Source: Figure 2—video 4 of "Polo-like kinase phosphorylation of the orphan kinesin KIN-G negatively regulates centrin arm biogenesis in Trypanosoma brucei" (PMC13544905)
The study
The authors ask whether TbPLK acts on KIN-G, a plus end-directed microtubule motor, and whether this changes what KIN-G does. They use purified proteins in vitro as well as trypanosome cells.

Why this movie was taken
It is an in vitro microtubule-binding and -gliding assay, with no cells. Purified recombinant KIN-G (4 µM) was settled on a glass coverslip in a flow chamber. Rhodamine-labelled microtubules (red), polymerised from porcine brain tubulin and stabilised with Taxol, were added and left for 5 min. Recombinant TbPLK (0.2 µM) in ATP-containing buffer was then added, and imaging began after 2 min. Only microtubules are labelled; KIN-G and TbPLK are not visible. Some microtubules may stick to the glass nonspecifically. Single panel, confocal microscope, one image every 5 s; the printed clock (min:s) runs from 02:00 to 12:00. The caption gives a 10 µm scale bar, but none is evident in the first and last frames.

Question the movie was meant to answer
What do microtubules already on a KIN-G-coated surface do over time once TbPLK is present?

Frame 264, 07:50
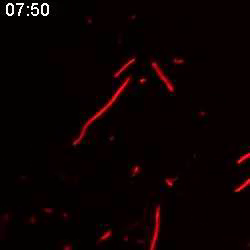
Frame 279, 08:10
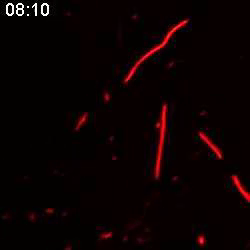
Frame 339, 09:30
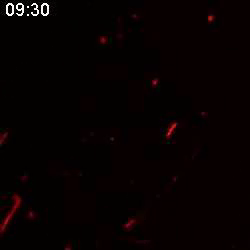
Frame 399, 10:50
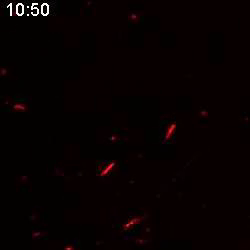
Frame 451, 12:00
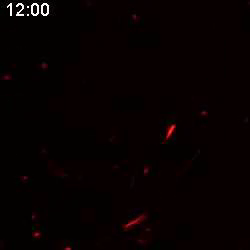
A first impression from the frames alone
Microtubules are lost from the surface without the remaining gliders slowing. Frames: long filaments leave after about 08:10 and few replace them, yet rods entering after 09:30 and the last rod (10:30-11:45) step at about the earlier pace. Established: gliding speed at saturating ATP depends mainly on motor stepping rate, while landing rate depends on the number of binding-competent motors. Inference: capture fails while heads already engaged still step normally. This could be an all-or-none loss of a subset of KIN-G heads, possibly phosphorylated by TbPLK, rather than a graded slowing of every motor. It is more specific than 'the kinase inhibits the motor'. Supply was not measured here, so depletion remains possible.

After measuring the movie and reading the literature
Microtubules leave by gliding off, without slowing
After the kinase is added, gliding microtubules first become more numerous and then disappear from this one field mostly by moving out of the picture at full speed (about 10 of 12 late filaments), so the movie cannot tell switched-off motors from a shortage of new microtubules.

The tests that would decide the cause cannot be run on this movie: fresh microtubules added late, kinase-dead or buffer addition, diluted KIN-G, and phosphorylation over the same minutes. What follows describes one field.

When a kinase weakens a motor's grip on microtubules, a gliding surface can empty in three ways: filaments slow, let go, or run off and are not replaced. This field shows mainly the third.

The loss is seen. Moving filament length rises from 18 px in the first minute to over 300 px in minutes 4 and 6, then falls to 20-40 px after 09:00. Since few filaments glide at 02:00, this is a wave of gliders passing, not a steady decline of ones already moving. Three of three active controls do not empty, though they end by 09:00.

Mobile filaments do not slow. Before 08:10 the median is 3.75 px/s (n=30), later 4.12 (n=6), ratio 1.10 with a range of 0.96-1.23. Only 2 filaments cover the time after 09:00. The last rod travels about 17 of its own lengths.

About 10 of 12 late filaments of at least 18 px went out over the border, 2 arrested, and none was seen released; the detector would catch about 60% of releases. Edge entries fall from 6-9 per minute to 0-2.

Three results go against a clean story. Three short rods arrive gliding and stop, and one of them then disappears mid-field, so 'the remaining gliders do not slow' holds only for those that stay mobile. Static filaments are also common in two of three active controls, so these stops do not point to the kinase. And the last rod's long run argues that active motors were still closely spaced on its path, which favours a shortage of microtubules over a loss of motors.

All-or-none loss of heads is compatible with this but untested. Gliding speed is known to be nearly independent of the number of bound kinesins, while landing rate reports active motor density. Constant speed argues against graded slowing of all motors and separates nothing else.

The paper reports about 83% loss against about 30% in buffer and calls it detachment. Its Figure 2 could not be opened; the text read gives no speed or exit route. Phosphorylation that weakens kinesin binding is known for Cin8, where speed rises. What is left as new is a caution: in this field disappearance is mostly run-off without replacement.

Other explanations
1. Depletion or local supply. For: two waves with a trough at 05:30, one 250-px field, about 10 of 12 exits over the border, the last rod running normally. Against: controls do not empty, the paper's buffer control loses only about 30%. About 0.35.
2. Release of bound microtubules (the authors' 'detachment'). For: one arrested short rod disappears mid-field at 11:05; two specks of 9 px were also flagged earlier. Against: 0 of about 12 late filaments of at least 18 px seen released; detector finds about 60%. About 0.12 as the main route in this field.
3. Graded slowing of every motor. Against: late/early ratio 1.10 (0.96-1.23). But only 2 filaments after 09:00. About 0.03.
4. Stuck heads or roadblocks accumulate. For: 3 late arrests. Against: static filaments are also common in 2 of 3 active controls; other late rods pass freely. A contributor, about 0.05 as main cause.
5. Bleaching, defocus, display scaling. Against: held rods and some specks stay visible to 12:00. Under 0.03.

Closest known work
Nearest: PMC6510761 (opened, passages): gliding velocity showed no correlation with the number of bound kinesins, and landing rate measures motor density. Same principle; no kinase.
PMC13544905 (source, opened): same loss; no speed for this experiment, and calls it detachment.
PMC2586618 (opened, passages): landing rate proportional to active kinesin density. Same logic; casein, not phosphorylation.
PMC4877575 (opened, passages): motor-domain phospho-mimic Cin8 binds more weakly and moves faster; cites an affinity loss for ZEN-4. Different kinesin, single molecules, speed changes.
PMC13196361 (opened, passages): oxidised KIF1A loses processive motors and also slows. Contrast case.
PMC9203973 (review, opened, passages): motor-domain phosphorylation inhibits kinesins; GSK3beta on fly kinesin lowers run length and velocity.
PMC11633155 (opened, passages): KIN-G alone glides at about 0.46 µm/s.
Left as new: the speed-time record and exit count for KIN-G with TbPLK in one movie.

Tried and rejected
Absolute speed between movies (3.95 against 2.75 and 2.33 px/s) was dropped: no scale bar is visible and pixel size may differ. Counting landings was dropped: isolated mid-field appearances are too rare in every movie (0-1). Interior track ends were not used as releases: many are crossings. The two track-based 'vanish' flags are not releases: the 09:20 rod persists and the 07:35 rod dims for one frame and carries on. The automatic arrest finder missed the late arrests; they were found by eye and by fixed-position checks, so arrests were not counted by the same method in controls. Rising static share as a sign of kinase action was dropped after the K70R and Fig 3 KIN-G movies showed similar shares.

